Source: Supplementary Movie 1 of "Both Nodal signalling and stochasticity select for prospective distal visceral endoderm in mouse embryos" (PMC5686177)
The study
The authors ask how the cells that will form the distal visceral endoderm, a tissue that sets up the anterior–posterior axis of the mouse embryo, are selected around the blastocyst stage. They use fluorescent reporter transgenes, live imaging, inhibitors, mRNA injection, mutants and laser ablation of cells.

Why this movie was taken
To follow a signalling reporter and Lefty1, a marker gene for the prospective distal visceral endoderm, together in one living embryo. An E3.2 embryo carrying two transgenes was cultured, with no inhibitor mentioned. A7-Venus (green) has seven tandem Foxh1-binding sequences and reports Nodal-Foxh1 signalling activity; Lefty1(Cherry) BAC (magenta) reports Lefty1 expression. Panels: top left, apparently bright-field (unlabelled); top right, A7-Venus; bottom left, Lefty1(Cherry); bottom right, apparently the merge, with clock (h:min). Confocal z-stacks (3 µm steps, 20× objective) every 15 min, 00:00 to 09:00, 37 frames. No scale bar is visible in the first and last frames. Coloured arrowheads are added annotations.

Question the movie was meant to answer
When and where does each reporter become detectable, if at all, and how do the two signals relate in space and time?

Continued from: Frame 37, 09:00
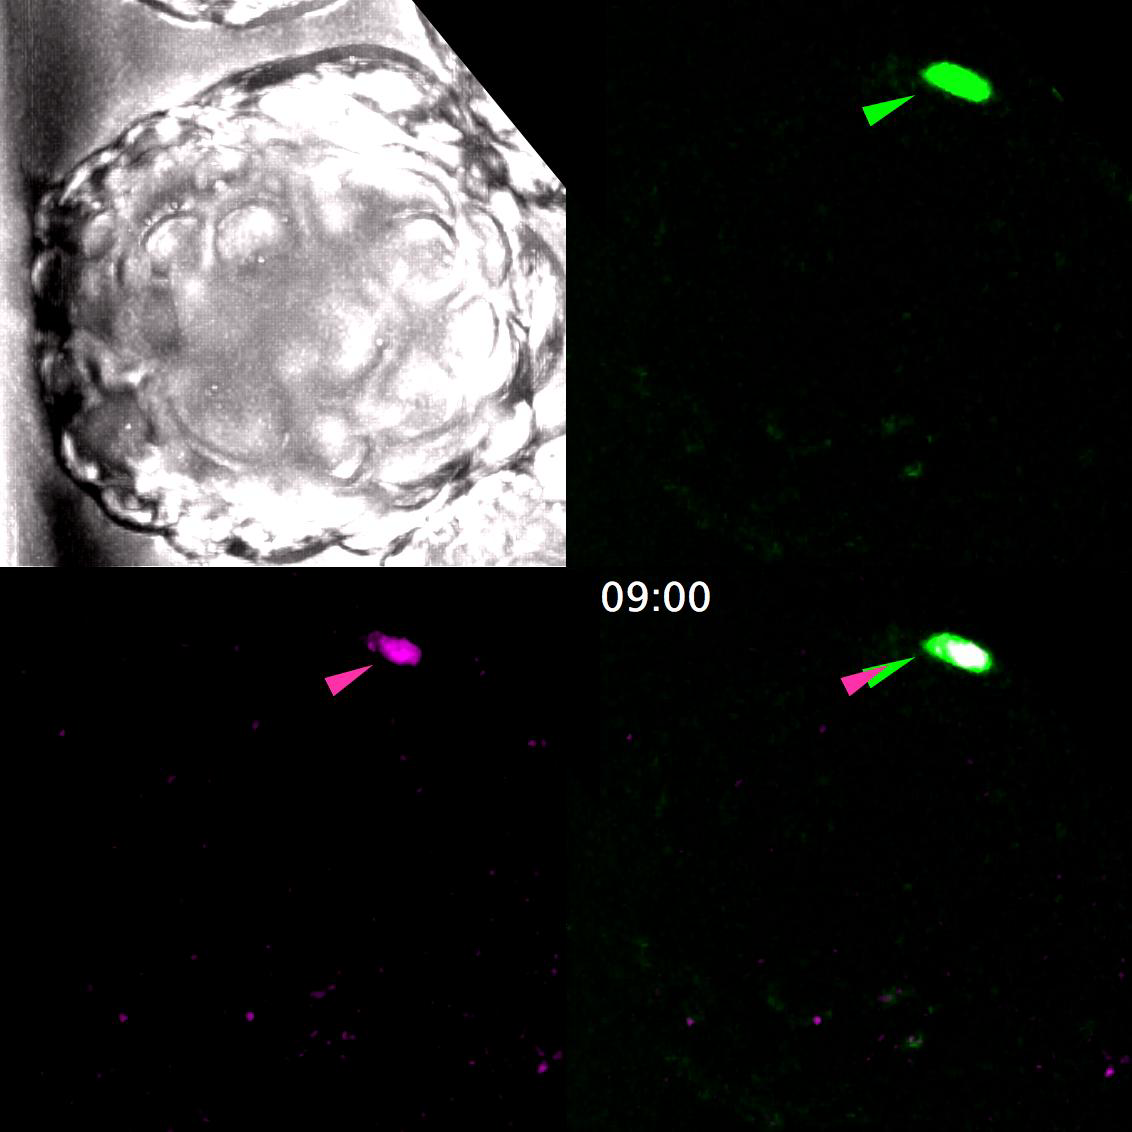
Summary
The system is a blastocyst in which Nodal, through Smad2/3 and Foxh1, is known to activate target genes including its own inhibitor, Lefty1. For about seven hours no cell was convincingly reporter-positive. Weak A7-Venus haze recurred along the rim away from the second embryo; it rose by about 02:30, then stayed level, never filled a cell and later faded along with the background, so it is best read as autofluorescence. Meanwhile the embryo shrank by about 7% in diameter between 00:30 and 00:45, enlarged by about 14% by 05:15, held its size until about 07:45, and grew a further few percent by 08:45. Trophectoderm leaking and then pumping fluid back into the cavity would explain this, although roll and focus changes contribute.

At 07:15 one cell just inside the outer layer, on the side facing the second embryo, began to show Venus. It was a compact disc by 07:45 and brightened more than fourfold between 08:00 and 08:15, then approached saturation. Lefty1(Cherry) appeared in the same cell at 08:30 and was strong by 09:00. No other cell in this embryo became convincingly positive, although a faint Venus patch appeared right beside the first cell at 09:00, so strong activation was local. Lefty1 may restrain Nodal in neighbouring cells, but nothing here tests that.

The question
Partly answered. A7-Venus becomes detectable in one cell at 07:15 and is convincing by 07:45; Lefty1(Cherry) follows at 08:30, about 75 minutes after the first Venus and about 15 after its steep step, give or take the 15-minute sampling. From 08:30 Cherry lies within the Venus-positive area, so both signals very probably share one cell. Bleed-through is unlikely, because the cell was bright in Venus without Cherry at 08:15. The order fits Foxh1-dependent activity preceding Lefty1, but maturation and detection differences could set it, and one cell in one embryo cannot establish causation. In the companion movie with the Nodal-receptor inhibitor SB431542, no cell-like Cherry appeared over 23 hours, which supports dependence on this pathway, although some Venus remained visible there. Lefty1 is known to be expressed asymmetrically in the forming primitive endoderm of the blastocyst (PMC4216468), but lineage and DVE fate are not shown here. Earlier haze and transient Cherry in neighbouring embryos do not change this answer.

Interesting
First, Venus steps up abruptly after a faint start, suggesting a switch-like response, perhaps through Nodal's Foxh1-dependent self-amplification. Confidence is low, because the signal changes shape in the same 15 minutes and the cell may have moved into better view. Unsaturated volume measurements with a constitutive nuclear reporter, with and without Nodal receptor inhibitor, would test this.

Second, the reporting cell's signal changes from a disc to an ellipse lying along the outer layer as Venus rises, before Cherry appears. It could be flattening into an epithelium or changing position, but roll could produce the same shape; confidence is low. A membrane marker with three-dimensional tracking, then Gata6, Nanog and Cdx2 staining, would resolve shape and lineage.

Third, shrinkage and regrowth precede reporter onset, and the late growth roughly coincides with the steep rise. Cavity growth might alter ligand concentration or cell contacts, and so who responds. The main size changes are fairly secure, but any link is speculative. Blocking sodium pumping with ouabain or draining the cavity, then timing Venus onset in many embryos, would test it.

